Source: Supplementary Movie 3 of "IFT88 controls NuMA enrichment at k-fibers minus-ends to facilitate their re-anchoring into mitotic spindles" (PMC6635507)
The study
The authors cut kinetochore fibres (k-fibres, microtubule bundles attached to chromosomes) with a laser in dividing pig kidney LLC-PK1 cells, and test what the intraflagellar transport protein IFT88 does there.

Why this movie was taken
It compares a control siRNA cell (left) with an IFT88 siRNA cell (right), as labelled. Both stably express YFP-NuMA and are stained with SiR-Tubulin for microtubules. The colours are not stated for the movie; NuMA is probably green and microtubules red, with overlap yellow. Cells were treated with the kinesin-5 inhibitor STLC, so spindles are monopolar. Early frames are labelled "Pre-ablation"; one k-fibre per cell is then cut. Spinning disk confocal; the methods give three images 1 s apart before ablation, then one every 3 s for up to 2 min, the first about 1 s after the cut. No clock or scale bar is visible in the frames supplied.

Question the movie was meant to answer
Where is NuMA before and after a k-fibre is cut, and does this differ between the control and IFT88-depleted cells?

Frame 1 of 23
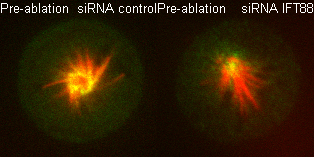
Both cells are held in mitosis with a monopolar spindle: STLC blocks kinesin-5, so the centrosomes cannot push apart and k-fibres radiate from one common pole toward chromosomes, which are unlabelled here. K-fibre plus ends sit at kinetochores, and many minus ends gather near the pole. In other work, NuMA binds minus ends and recruits dynein-dynactin, which walks toward the minus ends of neighbouring microtubules and so focuses the pole. Cutting a k-fibre leaves a chromosome-attached stub with fresh minus ends; NuMA normally collects there within seconds and dynein hauls the stub poleward [PMC5706958]. IFT88, best known for building cilia, also works with dynein in mitosis, in a complex that carries microtubule clusters to the poles [PMC11901018], so the test is whether NuMA still reaches new minus ends without it.

Nothing has been cut yet. In the control, NuMA is concentrated with microtubules in a ring around the pole centre, while most outer k-fibres carry mainly tubulin signal, as expected if NuMA marks clustered minus ends; the longest bundle also carries some NuMA along its length. In the IFT88-depleted cell, NuMA also sits at the pole, as a smaller patch, with k-fibres fanning mostly to one side and faint NuMA just beyond the pole. The patch is dimmer, but so is that cell's cytoplasm: NuMA stands about six-fold above cytoplasm there, against five- to six-fold in the control. Depletion has therefore not abolished polar NuMA, and the lower brightness probably reflects YFP-NuMA expression. The lopsided shape could come from spindle tilt or focus.

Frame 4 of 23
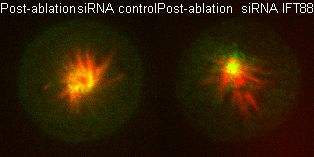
The laser has now cut k-fibres in both cells, exposing new microtubule ends. In the control, the k-fibre opposite the longest bundle has lost its middle, leaving a short, isolated stub far from the pole. In the IFT88-depleted cell, a gap crosses the thick bundle and apparently its neighbour, so more than one k-fibre may be severed; some tubulin signal remains in both gaps. The stubs beyond the cut keep their length and direction, probably because kinetochores hold their plus ends and k-fibre microtubules resist depolymerisation. On the pole side, newly exposed plus ends usually shrink quickly, which may widen the gaps, though the laser itself also destroys or bleaches tubulin.

The control stub's inner end already carries a faint trace of NuMA, just above the cytoplasm, so binding may begin within about a second of the cut. The depleted cell's stub shows no such spot. Polar NuMA in the depleted cell is suddenly about 40% brighter. Such a fast jump, with neighbouring k-fibres also sharper, fits a focus shift better than new recruitment. Focus probably moved in the control too: its longest bundle fades along its outer half in the same image, while NuMA in the ring keeps its level relative to the cytoplasm.

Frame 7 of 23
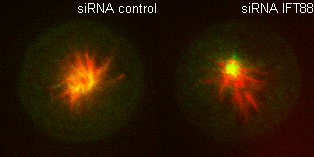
In the control, NuMA now occupies the cut k-fibre and the stub has started poleward. The faint trace at the stub's inner end roughly doubles by the image after the cut image (nominally 4 s) and is brighter again in the next, while the outer end stays put. Between about 7 and 10 s the whole stub jumps inward by about its own length, with NuMA leading at the spindle edge. NuMA arriving before movement fits its known role: it binds new minus ends and recruits dynein, which probably pulls the stub along neighbouring microtubules. The motor itself is not visible here.

In the IFT88-depleted cell, the marked stub has hardly moved and its inner end carries no distinct NuMA, though polar NuMA stays bright. So a shortage of NuMA is unlikely to explain the bare end; delayed recruitment is possible, as is a stub lying partly out of focus. Its gap is nevertheless narrowing, mainly because tubulin signal advances from the pole side. Tubulin signal has largely returned across the neighbouring bundle's gap, so that fibre may have been bleached rather than severed, or microtubules may have bridged it.

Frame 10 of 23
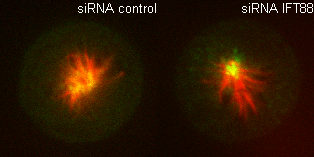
In the control cell, the cut k-fibre reaches the dense part of the spindle and has probably been reincorporated by about 19 s (nominal). After its jump, the NuMA-marked inner end creeps inward only slightly and stalls at the spindle edge, outside the NuMA ring; the tubulin of the stub is still faintly visible at 13 s, and the NuMA spot weakens over the next two images until neither can be picked out. That fits dynein delivering the stub to neighbouring k-fibres, with its NuMA merging into the spindle's own, although a stub leaving focus would also vanish. Elsewhere in this spindle, a k-fibre with a hooked outer end becomes distinct, either because it is bending or because it is coming into focus.

In the IFT88-depleted cell, the stub's outer end stays almost where it was, so the chromosome has probably not been pulled in. Its inner end still shows no distinct NuMA. The gap nevertheless keeps filling with tubulin signal between the stub and the thick bundle beside it. Filling without hauling suggests microtubules regrowing from the pole side or the stub bundling with its neighbour. Polar NuMA becomes patchier without losing its enrichment over cytoplasm.

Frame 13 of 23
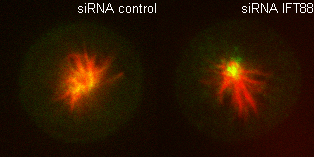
The control spindle has largely settled. No separate NuMA-capped stub reappears, consistent with the stub having been reincorporated by about 19 s, and the k-fibre with the hooked outer end stays bent. NuMA stays among the microtubules around the pole; it looks dimmer, but the cytoplasm dims in parallel, so this is bleaching rather than loss of NuMA from the pole.

In the IFT88-depleted cell, the cut fibre now looks continuous with the polar bundle by about 28 s (nominal), yet its outer end has barely moved in 9 s. The gap was therefore filled in place rather than closed by hauling the stub poleward. The pole itself has crept a little way toward the stub since the cut, which contributes only a small part of the closure. Microtubules regrowing from the pole side, or bundling with the neighbouring fibre, could do the rest; overlap in projection could also mimic a repair. No distinct NuMA marks the former cut, while NuMA remains abundant at the pole, so the contrast with the control is still in recruitment and movement at the new minus ends. With one cell per condition, this fits a role for IFT88 but cannot establish it.

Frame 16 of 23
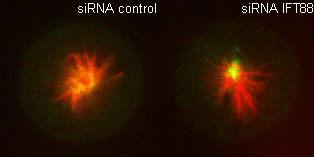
The IFT88-depleted spindle is slowly rearranging, although the repaired fibre persists to about 37 s after the cut (nominal). Its pole and the fibres beside it keep drifting toward the cut side, while the repaired fibre's outer end keeps its distance along the fibre and swings a little sideways toward the neighbouring bundle. That sideways swing supports bundling. The shrinking pole-to-end distance means the outer end is no longer stationary relative to the pole, but because uncut fibres move with the pole, this looks like movement of the spindle rather than a stub being hauled in.

No distinct NuMA has built up along the former cut, so recruitment that was merely slow by several seconds looks less likely. If the gap was truly bridged, however, few free minus ends may remain there to bind NuMA, so its absence now says less than its absence just after cutting. Polar NuMA keeps its enrichment over cytoplasm.

In the control, NuMA still lies among the microtubules around the pole and no separate NuMA-capped stub reappears. The hooked k-fibre grows more distinct, so it is bending further or rising into focus.

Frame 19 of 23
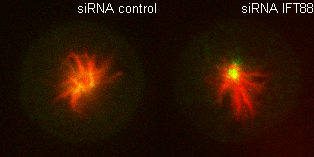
The depleted cell's pole continues to move toward the repaired fibre by about 46 s (nominal). The fibre remains continuous with the polar bundle and its outer end stays near its place in the cell, so the pole-to-end distance is shrinking mostly because the pole moves. Its chromosome has probably not been drawn in, although a stub held firmly by its chromosome could instead pull a mobile pole toward itself; the movie cannot separate these. The fibre's persistence makes chance overlap somewhat less likely than a real connection by regrowth or bundling, though projection cannot be excluded. NuMA forms a slightly rounder, more compact patch at the pole, while the faint NuMA just beyond it becomes weaker; slow rearrangement or focus drift could explain both. NuMA's continued polar enrichment again indicates that depletion, if effective here, spares its retention at established minus ends, leaving new minus ends as the apparent difference.

In the control, NuMA still lies among the microtubules around the pole and no NuMA-capped stub re-emerges. A thin, faint microtubule strand reaches out briefly on the cut side, and a neighbouring k-fibre there stands out more clearly, so this side of the spindle is still changing or shifting in focus.

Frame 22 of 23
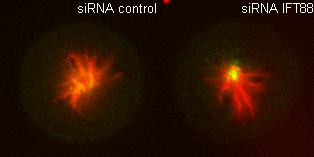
The control spindle again has a short fibre at the site of the cut k-fibre by about 55 s after the cut (nominal). It reaches a little over half as far from the pole as the original did and shows no NuMA cap, as expected if the cut k-fibre was taken back in at a shorter length, but another fibre entering focus would look the same. NuMA stays spread among the microtubules around the pole.

In the IFT88-depleted cell, the filled-in fibre still runs unbroken from the polar bundle to its outer end, with no NuMA focus along it. The pole's drift toward it has slowed, leaving the pole-to-end distance roughly 15% shorter than just after the cut. A k-fibre can shorten in this way only if subunits are lost, if the fibre slides along its neighbours or if it tilts out of plane; the movie cannot say which. Polar NuMA keeps its level relative to the bleaching cytoplasm. The control dealt with its cut within about 20 s, so a merely modest delay is now a poorer explanation for the depleted cell. Differences in cut geometry or in how completely the fibre was severed remain possible.

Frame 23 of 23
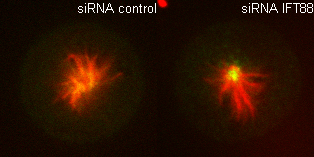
Neither spindle visibly changed in the last 3 s, to about 58 s after the cut (nominal). In the control, NuMA stays among the microtubules around the pole and no NuMA-capped stub re-emerges. In the IFT88-depleted cell, the filled-in fibre still reaches its outer end without a NuMA focus, while NuMA stays concentrated at the pole; slight differences in that patch are within flicker.

Overall, NuMA was polar in both cells before the cut, but only the control visibly gathered it on the stub before moving the stub inward. The depleted cell's outer end kept its place while the pole drifted somewhat toward it. In other work NuMA reaches new minus ends even when dynein-dynactin is inhibited, though more slowly, and dynactin then follows [PMC5706958]. A bare stub therefore suggests that IFT88 acts at or before NuMA's arrival, perhaps by helping deliver NuMA or hold it there, rather than only by powering dynein. That remains a guess: this is one cell per condition, with unequal cuts and no view of depletion or dynein.

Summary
STLC blocks kinesin-5, so each spindle has one pole from which k-fibres run to unlabelled chromosomes. NuMA is known to bind minus ends and recruit dynein, which focuses poles and pulls severed fibres inward [PMC5706958]. Before ablation, NuMA was polar in both cells: a ring in the control, a smaller patch in the IFT88-depleted cell, with similar enrichment over cytoplasm.

Cutting (about 1 s, nominal) left a separated stub in each cell. In the control, a faint NuMA trace at the stub's inner end became a clear spot by about 4 s. The stub jumped poleward between 7 and 10 s, slowed at the spindle edge and could not be distinguished from the spindle by about 19 s, so it was probably reincorporated. In the IFT88-depleted cell, the stub gained no distinct NuMA and its outer end barely moved within the cell. Its gap instead filled in place by about 28 s, mainly from the pole side, probably through regrowth or bundling with a neighbour. Through about 58 s, the depleted cell's pole drifted toward the repaired fibre, shortening the pole-to-end distance by roughly 15%, and in the control a short fibre appeared at the cut k-fibre's site. NuMA remained polar in both; its gradual dimming there matches bleaching.

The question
Before the cut, NuMA is polar in both cells (frame 1). Afterwards, the control also gathers NuMA on the cut k-fibre (faintly in frame 4, clearly in frames 5–8) before and during its poleward movement, then keeps it only among the spindle microtubules. The IFT88-depleted cell keeps polar NuMA but shows no distinct NuMA at the stub (frames 4–13), nor later along the filled-in fibre (through frame 23).

The movie answers partly. The difference is visible, but there is one cell per condition, the cuts are unequal, severing may have been incomplete in the depleted cell, and focus shifts in both cells at the cut. It supports a role for IFT88 in NuMA recruitment to new minus ends without establishing it.

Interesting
1. The depleted cell's gap fills without the stub's outer end moving inward (frames 4–13), and the pole later drifts toward it. Polar-side microtubules may regrow, or the stub may bundle with its neighbour, reconnecting the fibre with little transport. Filling is fairly clear; true reconnection is uncertain. In another control and depleted pair from this study the gap also fills in both cells, sooner in the control, so filling itself is probably not specific to IFT88 loss. Photoactivated tubulin marks on the stub, EB1 imaging and z-stacks, or recutting the fibre, could test it.

2. Control NuMA surrounds a NuMA-poor centre, whereas the depleted cell has a compact patch (frame 1). The microtubules of that other pair show the same contrast, a ring in the control and a compact focus in the depleted cell. IFT88 loss might alter how minus ends are arranged around the centrosomes. Confidence is low, because spindle tilt and focus could produce this. Three-dimensional imaging of NuMA with a centrosome marker in many cells, with siRNA-resistant IFT88 rescue, would test it.

3. Faint NuMA lies just beyond the depleted cell's pole, where tubulin signal is weak, and it fades as the pole moves away. It could be a pool not bound to microtubules, perhaps NuMA clusters or cortical NuMA. The signal recurs, but its identity is a guess. Membrane and dynein markers, z-stacks and FRAP would help identify it.

